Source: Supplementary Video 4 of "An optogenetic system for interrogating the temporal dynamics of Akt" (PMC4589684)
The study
The authors built a photo-activatable Akt from two parts. The Akt kinase domain is fused to the light-sensitive domain of plant CRY2 (CRY2-Akt), and its partner CIBN is anchored at the plasma membrane (Myr-CIBN). Blue light is meant to bring CRY2-Akt to the membrane, where upstream kinases can activate it. They use the system to examine processes downstream of Akt in cultured cells.

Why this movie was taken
To look at a living cell while Akt is switched on by light. A serum-starved C2C12 cell (mouse muscle line) expressing Myr-CIBN and CRY2-Akt was stimulated with 440-nm laser light 12 times at 1-min intervals. The single panel is a greyscale transmitted-light view with relief-like shading; no fluorescent marker is shown. The printed clock runs from 00:00 to 56:00, read as min:s, over 57 frames, about 1 min apart. The frames shown do not mark when the light was given, and its start time is not stated. Scale bar 10 µm.

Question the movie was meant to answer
Does the cell's shape, edge or surface change over the recording with light stimulation of Akt, and if so when, where and how?

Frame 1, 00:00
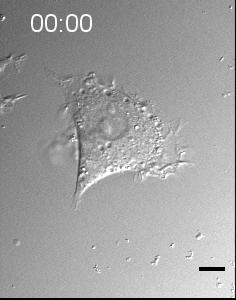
This is a single mouse myoblast, spread and anchored to the dish, whose edge shape depends on the balance between actin polymerisation pushing the membrane out, myosin contraction pulling it in, and adhesions holding it down. Normally growth factors activate PI3K, the PIP3 it makes draws Akt to the plasma membrane, and PDK1 and mTORC2 phosphorylate it there. Serum starvation should keep that input low. Here blue light is meant to bring CRY2-Akt to Myr-CIBN instead, testing whether membrane-recruited Akt can by itself remodel the cell surface. Contrast comes from refractive gradients, so neither recruitment nor Akt activity is visible, only shape.

At the start the cell looks quiescent at its margins. Two smooth, concave sides meet at a narrow tail, as expected of cortex under tension between adhesions. Near the nucleus, a lobed process leaves the longer concave side and rises out of focus, so it is probably not attached to the dish. The side facing away from the tail has only short spikes, with vesicles and granules lying almost at the border and no broad, organelle-free lamellipodium. One flank does carry a thin, ribbed sheet with fine projections, which could be filopodia or retraction fibres; one frame cannot tell advance from withdrawal. The nucleus, with probable nucleoli, sits in granular cytoplasm and looks intact. This is the baseline against which any later protrusion or ruffling must be judged.

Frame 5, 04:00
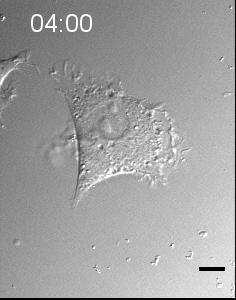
The myoblast is actively remodelling its edge, but only on the sides away from the tail. On the flank with the thin sheet, the long spike and folds along its border disappear within about three minutes. A ridge then stands up along the sheet's outer rim by 03:00, and at 04:00 a ridge still runs behind a finely spiked edge, while the organelle-free margin reaches further along the flank. This looks like ruffling: probably Arp2/3-driven actin pushes out membrane that adheres poorly, lifts and folds back. The corner opposite the tail also replaces its spikes with a short, finger-ribbed sheet.

The concave sides, tail and nucleus hold their positions, so tension and anchorage there persist. My "quiescent" reading therefore fits only those sides.

Akt recruitment could feed such ruffling through Rac, but with the light timing unknown this may be baseline activity. The neighbouring cell's edge advances and reshapes too, and whether it carries the constructs is unknown.

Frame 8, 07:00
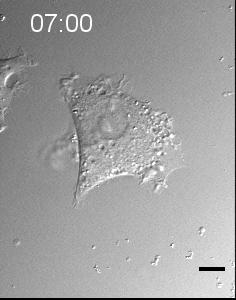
The myoblast keeps turning over its protrusions without gaining much ground. On the active flank the ridge breaks up and the upper part of the thin sheet is gone by 07:00, leaving crowded round granules at the border. Farther down, a flatter, smoother sheet survives; its lower border has been drawn into a concave arc since 05:00, suggesting a tip held by adhesion while the membrane between is under tension. Beside it, the spiked corner gathers into a thick fold, probably membrane lifting where adhesion is weak.

At the far end of the long concave side, the finger-ribbed sheet folds up and pulls back by several micrometres between 05:00 and 07:00, as new folds and spikes rise along the adjoining edge. Protrusion is thus shifting between sites rather than expanding everywhere.

The granules could be organelles moving into the withdrawing margin, or macropinosomes from closed ruffles, but no closure is visible. The tail and nucleus hold still. The neighbour also keeps extending, so a specific Akt effect remains unproven.

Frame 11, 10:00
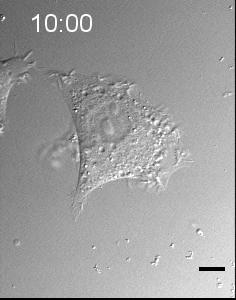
The myoblast now protrudes at sites that had been quiet, including its tail. The tail's narrow point opens into a small spiked fan by 08:00–09:00 and reaches about 5 µm farther by 10:00, so my division into a static tail and active opposite sides no longer holds. Actin assembly is probably pushing new membrane past the old adhesion; pure retraction would not carry the tip outward.

The corner nearest the neighbour sends out spikes from 08:00 and fills in with thin sheet. By 10:00 a fine fibre spans most of the gap, though which cell made it is unclear. On the active flank, the sheet regrows, folds at its rim by 09:00, then carries inward folds and a spiked tip, while its concave arc persists. A thin veil also appears beside the lower corner.

The longer concave side holds its position, so tension and anchorage continue there. The shorter one stays smooth and concave but its whole border creeps outward by about 2 µm, with granules following it, so it is slowly spreading rather than anchored; probably adhesions along it advance or tension eases. More widespread protrusion would fit Akt acting upstream of Rac, but the unknown light timing leaves spontaneous spreading possible.

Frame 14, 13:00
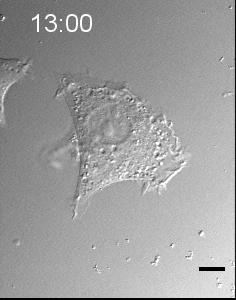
The myoblast is converting much of its new protrusion into ruffles, so the edge rearranges without a clear net gain. On the active flank, thin sheet fills the concave arc during 11:00–12:00, and by 13:00 its rim stands as a thick, straight ridge while the spiked tip beside it has drawn back about 3 µm. Probably actin pushes membrane out faster than adhesions can secure it, so it lifts. Higher on this flank, a straight ridge at 11:00 becomes a scalloped, curled fold by 13:00; such curls can close into macropinosomes, but I see no closure.

The fibre toward the neighbour is gone by 11:00, and the facing corner shortens and curls while the neighbour loses its spikes. Contact inhibition is possible, though contact was never certain. The tail's fan gathers into a narrow point with a thin veil beside it; its tip holds, so the earlier advance has stalled.

Both concave sides persist, so contractile support survives. Ruffling fits Akt–Rac signalling but does not establish it.

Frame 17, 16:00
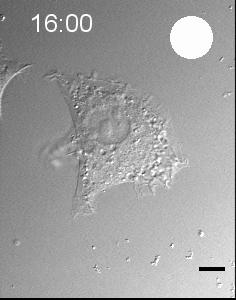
A disc first appears beside the clock at 16:00 and probably marks the first light pulse. If so, the earlier ruffling was baseline activity in this starved myoblast, and my attempts to fit it to light-driven Akt should be dropped. Changes already under way by 15:00 also predate the pulse.

The cell was still swapping protrusions. On the active flank, the straight ridge folds inward by 14:00, and short, ribbed sheets with spikes replace it by 16:00, probably as unanchored lamellipodia collapse and actin reassembles at the rim. The corner facing the neighbour extends steadily by about 5 µm, while the neighbour's edge draws into a smoother arc. The tail sprouts side spikes at 15:00 that fill into a broad, ribbed fan by 16:00, so its stall has ended.

The longer concave side and the raised process beside it hold their positions. The shorter concave side keeps its curve but advances by another micrometre or so, which brings its border about 3 µm outward since the start, all before or at the first pulse. Slow spreading therefore belongs to the baseline too, and any Akt effect must exceed it, for example as sustained ruffling or as spreading on the side that has so far stayed put.

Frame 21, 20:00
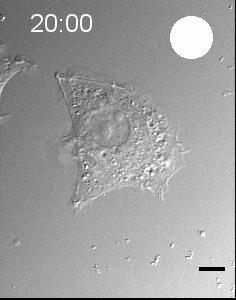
The disc is still present in every frame to 20:00, which supports reading it as the minute-by-minute light train. During this probable stimulation, the myoblast ruffles and spreads thin membrane along several borders, but it is not clearly expanding overall. The active flank folds into a thick ridge at 17:00, sends out long spikes at 18:00, and by 20:00 has a wider organelle-free sheet there. On the rounded margin between the neighbour-facing corner and that flank, another thin veil appears beyond a straight ridge at 19:00–20:00, so actin is probably assembling past an older, tensed edge. The shorter concave side goes on creeping outward at about its pre-light pace.

Elsewhere membrane withdraws. The tail's fan folds into a narrow point by 18:00, and the corner facing the neighbour pulls back about 4 µm. The raised, out-of-focus process beside the long concave side, unchanged up to 17:00, starts to shorten at 18:00 and is clearly smaller by 20:00. That comes two minutes after the first pulse; it could be a first response, with unattached membrane drawn back into the cell, or coincidence.

Rimmed vesicles behind the flank could be macropinosomes, though focus may have shifted. The wider sheets could be an early Akt–Rac response, but similar cycles preceded the light, and the neighbour ruffles too.

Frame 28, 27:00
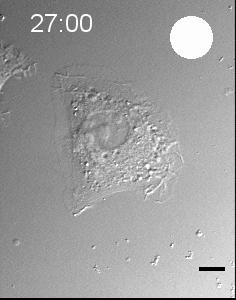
The myoblast now extends broad, flat lamellipodia over a border that had been held under tension, the first change to exceed its pre-light baseline. The long concave side, fixed in place until now, first lets out a small thin blister about 2 µm deep on its lower half at 21:00, 5 min into the pulses, then short folds and spikes near its middle by 24:00. A faint, organelle-free sheet emerges along it by 25:00 and by 27:00 runs from the neighbour-facing corner almost to the tail, roughly 5 µm beyond the granular body. Another sheet widens on the rounded margin, past the old straight ridge. Probably branched actin is assembling while new adhesions hold the membrane flat; local loss of contractile tension could help.

The active flank still ruffles, forming a thick, scalloped ridge at 25:00–26:00 that lies behind thin membrane at 27:00. The raised process is gone by 26:00, and the new sheet occupies its place, so its membrane may have been taken into the spreading edge. The shorter concave side keeps its curve and advances about 1.5 µm, no faster than before the light, but the granules behind it no longer follow, leaving a narrow clear strip.

The disc's 12 minutes, 16:00–27:00, match the 12 pulses. Spreading of the long side 5–11 min into them fits Akt acting through Rac, but the neighbour also fans out, and one cell cannot exclude coincidence or a direct light effect.

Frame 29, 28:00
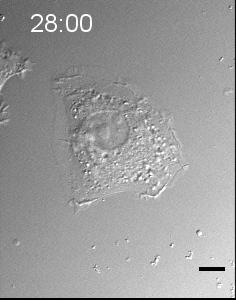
The disc is gone at 28:00, so the light train has probably ended, but the myoblast keeps its new lamellipodium along the long concave side. That sheet stays flat and organelle-free, with one short spike or fold near its middle, so its actin and adhesions outlast the last pulse by at least a minute. This says little about Akt shutoff, because CRY2–CIBN pairs are known to separate in the dark over several minutes.

Elsewhere the membrane is lifting. On the active flank, the thin membrane beyond the scalloped folds gathers into a nearly continuous ridge with a pointed corner, and granules now lie close behind it. The tail's rim likewise folds about 3 µm inward, leaving a faint tip at its old position. On the rounded margin between the neighbour-facing corner and the active flank, the veil now has a clear curved rim bearing a small fold, probably as its edge begins to ruffle. Poor anchorage of the newest membrane could explain all three, as before the light. The neighbour also draws in slightly, so one minute cannot show a light-off response.

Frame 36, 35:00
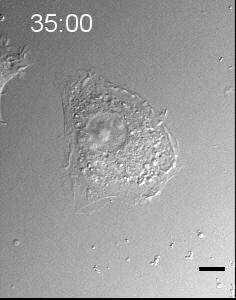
The myoblast keeps remodelling about 8 min after the probable last pulse, and nearly its whole margin now ruffles. The flat sheet along the long concave side does not last: by 29:00 its outer part lifts into a straight ridge running almost from the neighbour-facing corner to the tail, some 45 µm, several times longer than any ridge before the light. A faint veil appears beyond this ridge at 30:00, and by 35:00 stacked folds lie close to the granules. Actin is probably still assembling while adhesions fail to hold the new membrane.

The shorter concave side continues the slow advance it has made since before the light, a further 2–3 µm in this interval. Its granules stay where they were, so the clear strip behind the border widens to about 5 µm; its rim folds at 34:00 and its curve has almost flattened by 35:00. Outward actin assembly now probably outweighs cortical tension there. On the active flank, ridges re-form repeatedly; a rounded outline behind one at 35:00 could be a closing macropinosome.

Persistent ruffling could reflect slow CRY2–CIBN separation or lasting downstream signalling, but the neighbour's edge also remains active.

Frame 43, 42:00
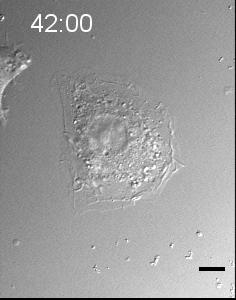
The myoblast keeps cycling between pushing out thin membrane and folding it back, 8 to 15 min after the probable last pulse. Along the rounded margin between the neighbour-facing corner and the active flank, a ridge lies close against the granules by 37:00. A spike-rimmed veil appears beyond it by 38:00, and by 40:00–42:00 a flat, organelle-free sheet makes that margin bulge outward by several micrometres. Probably actin reassembled at the rim and new adhesions held more of this membrane down.

The shorter, formerly concave side completes its slow advance: it gains about 2 µm, becomes straight or slightly convex by 40:00–42:00, and keeps a wide clear band behind it. Elsewhere there is little lasting gain. Ridges on the long side merge, split and crumple, ending in a small curled fold near the tail. The active flank raises another ridge by 41:00. The rounded outline there at 35:00 disappears by 37:00 without leaving a clear vesicle, so it was more likely a fold than a macropinosome.

CRY2–CIBN pairs are known to separate within about 5 min in the dark (PMC5309899), so residual recruitment explains this activity less well than lasting downstream signalling or baseline ruffling. The neighbour's edge fluctuates too, ending more compact.

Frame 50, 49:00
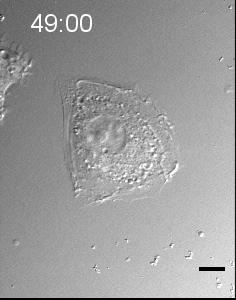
The myoblast is still ruffling 15 to 22 min after the probable last pulse, with no sign of settling. The rounded margin raises a ridge by 43:00, which at 44:00 runs almost unbroken from the neighbour-facing corner to the opposite pointed corner. By 46:00 a spike-rimmed veil lies beyond it. The sheet I thought new adhesions were securing at 42:00 was therefore only briefly anchored; probably actin keeps assembling at the rim while older membrane lifts and moves inward.

On the long side, scattered folds merge into one bowed ridge by 47:00, then straighten into near-parallel ridges, perhaps under actomyosin tension. The pointed corner snaps back 2–3 µm into a thick fold after 48:00, and the tail end of the long side withdraws several micrometres, so there is no net spreading. The shorter side stops advancing and raises ridges of its own.

With few CRY2–CIBN pairs expected to remain, baseline ruffling or lasting downstream signalling fits better. The neighbour also becomes spikier.

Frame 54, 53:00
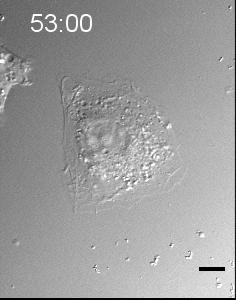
The myoblast swings back toward spreading 22 to 26 min after the probable last pulse, as flat, organelle-free sheets replace many of its ridges. The thick fold at the pointed corner disperses by 50:00, re-forms as ribs and spikes, and by 53:00 lies behind a smooth-rimmed veil a few micrometres farther out. The tail end of the long side, which had just withdrawn, carries a thin, spiked sheet several micrometres beyond its 49:00 border. Along the margin near the neighbour, the tall ridge moves inward and fades, leaving thin sheet outside it. Probably actin assembles at the rim while rearward flow carries older folds inward and new adhesions briefly hold the fresh membrane.

The outer border of the long side barely moves, but granules behind it shift inward, widening the clear band without an advance.

This renewed spreading makes good the withdrawal just before it rather than adding new ground, so it looks like one more cycle of an already remodelled edge. It comes too long after the light to need acute CRY2-Akt recruitment; slow downstream signalling or spontaneous cycling remains possible. The neighbour, meanwhile, becomes more compact.

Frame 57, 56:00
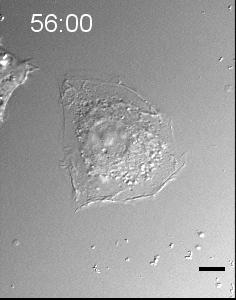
The myoblast ends the recording still ruffling, 26 to 29 min after the probable last pulse, with a broad actin-rich margin around a more compact organelle zone. Along the margin near the neighbour, granules draw back until a clear band several micrometres wide separates them from a thin raised rim, while the border itself advances little. Opposite this, sheets at the pointed corner lift, flatten into a smooth veil by 55:00, then fold into one nearly continuous ridge at 56:00. Probably rearward actin flow excludes organelles while weakly anchored rims lift. A ring near the neighbour-facing corner at 54:00 is not visible at 55:00, so I would not call it a macropinosome.

Compared with the start, clear lamella now borders most of the cell, including formerly concave sides. This lasting change fits Akt-driven remodelling, but ruffling began before the light, the neighbour also extends a spike, and slow spontaneous spreading remains possible without an unstimulated control.

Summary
A myoblast's outline reflects actin pushing membrane out, adhesions holding it and myosin tension pulling it in. Light-recruited Akt is meant to shift this balance, but neither recruitment nor kinase activity is visible here. At 00:00 two smooth concave sides meet at a tail, a raised process leaves the longer side, and granules lie close to most borders. Before light, the opposite flank already ruffles by 03:00–04:00, the tail extends by 10:00, and the shorter concave side creeps outward about 3 µm by 15:00–16:00.

A disc from 16:00 to 27:00 probably marks the 12 pulses. The raised process, unchanged until 17:00, shortens from 18:00 and is gone by 26:00. The long concave side, fixed until then, lets out a small veil at 21:00 and carries a flat sheet about 5 µm wide by 27:00. The shorter side keeps advancing at roughly its pre-light pace, near 0.3 µm/min, until about 40:00.

After the disc disappears, sheets lift into ridges up to about 45 µm long, flatten and re-form. By 56:00 clear lamella borders most of the cell, and both concave sides are filled out. Actin assembly with rearward flow probably drives this cycling.

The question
Partly. The cell's shape, edge and surface all change, but not all changes begin with the light. Ruffling, tail protrusion and the shorter side's advance precede the disc (00:00–15:00), and that side's pace does not clearly change when the light starts. Three changes do begin during or just after probable stimulation: the raised process collapses from 18:00, the long side spreads from 21:00 and broadly by 25:00–27:00, and from 29:00 ruffles form ridges several times longer than before. Comparing 10:00, 15:00, 27:00 and 56:00 shows this best: the long side gains about 5 µm only after light begins, while the shorter one gains about 10 µm in a slow advance that began before it. The total footprint rises only by roughly a tenth from the last minutes before light to 28:00–35:00 and then falls back slightly. The authors present the movie as membrane ruffling upon CRY2-Akt activation, and the long side's timing fits that. One cell, an already active baseline, an active neighbour and no unstimulated or construct-free control leave causation open.

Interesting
First, the starved myoblast ruffles and spreads before light. This could be residual growth signalling, dark CRY2–CIBN binding or normal behaviour. The activity is clear, its cause unknown. Compare cells with and without constructs, with PI3K or Akt inhibitors, and image tagged CRY2-Akt before light.

Second, ruffling continues nearly 30 min after the probable last pulse, although CRY2–CIBN pairs separate within about 5 min (PMC5309899), and in the study's HEK-cell movie CRY2-Akt is back in the cytoplasm about 6 min after a pulse. In other cells, ruffling driven by light-activated Rac1 needed continuous illumination (PMC8042924). Yet in the study's FoxO1 movie of another C2C12 cell, FoxO1 leaves the nucleus during the pulses, returns, and leaves again about 45 min after the last one, so signalling downstream can outlast recruitment or recur. Whether that sustains the ruffling here, or whether it is spontaneous, is open. Record Akt and Rac reporters after light, adding an Akt inhibitor at light-off.

Third, clear lamella forms in two ways. Along the shorter side the border advances while granules stop following after about 17:00; elsewhere the granules move inward with little border advance (49:00–56:00). Rearward actin flow may exclude organelles, or microtubule motors may pull them inward. I am fairly sure of the separation, not the mechanism. Track labelled organelles and actin while inhibiting Arp2/3, myosin II or dynein.

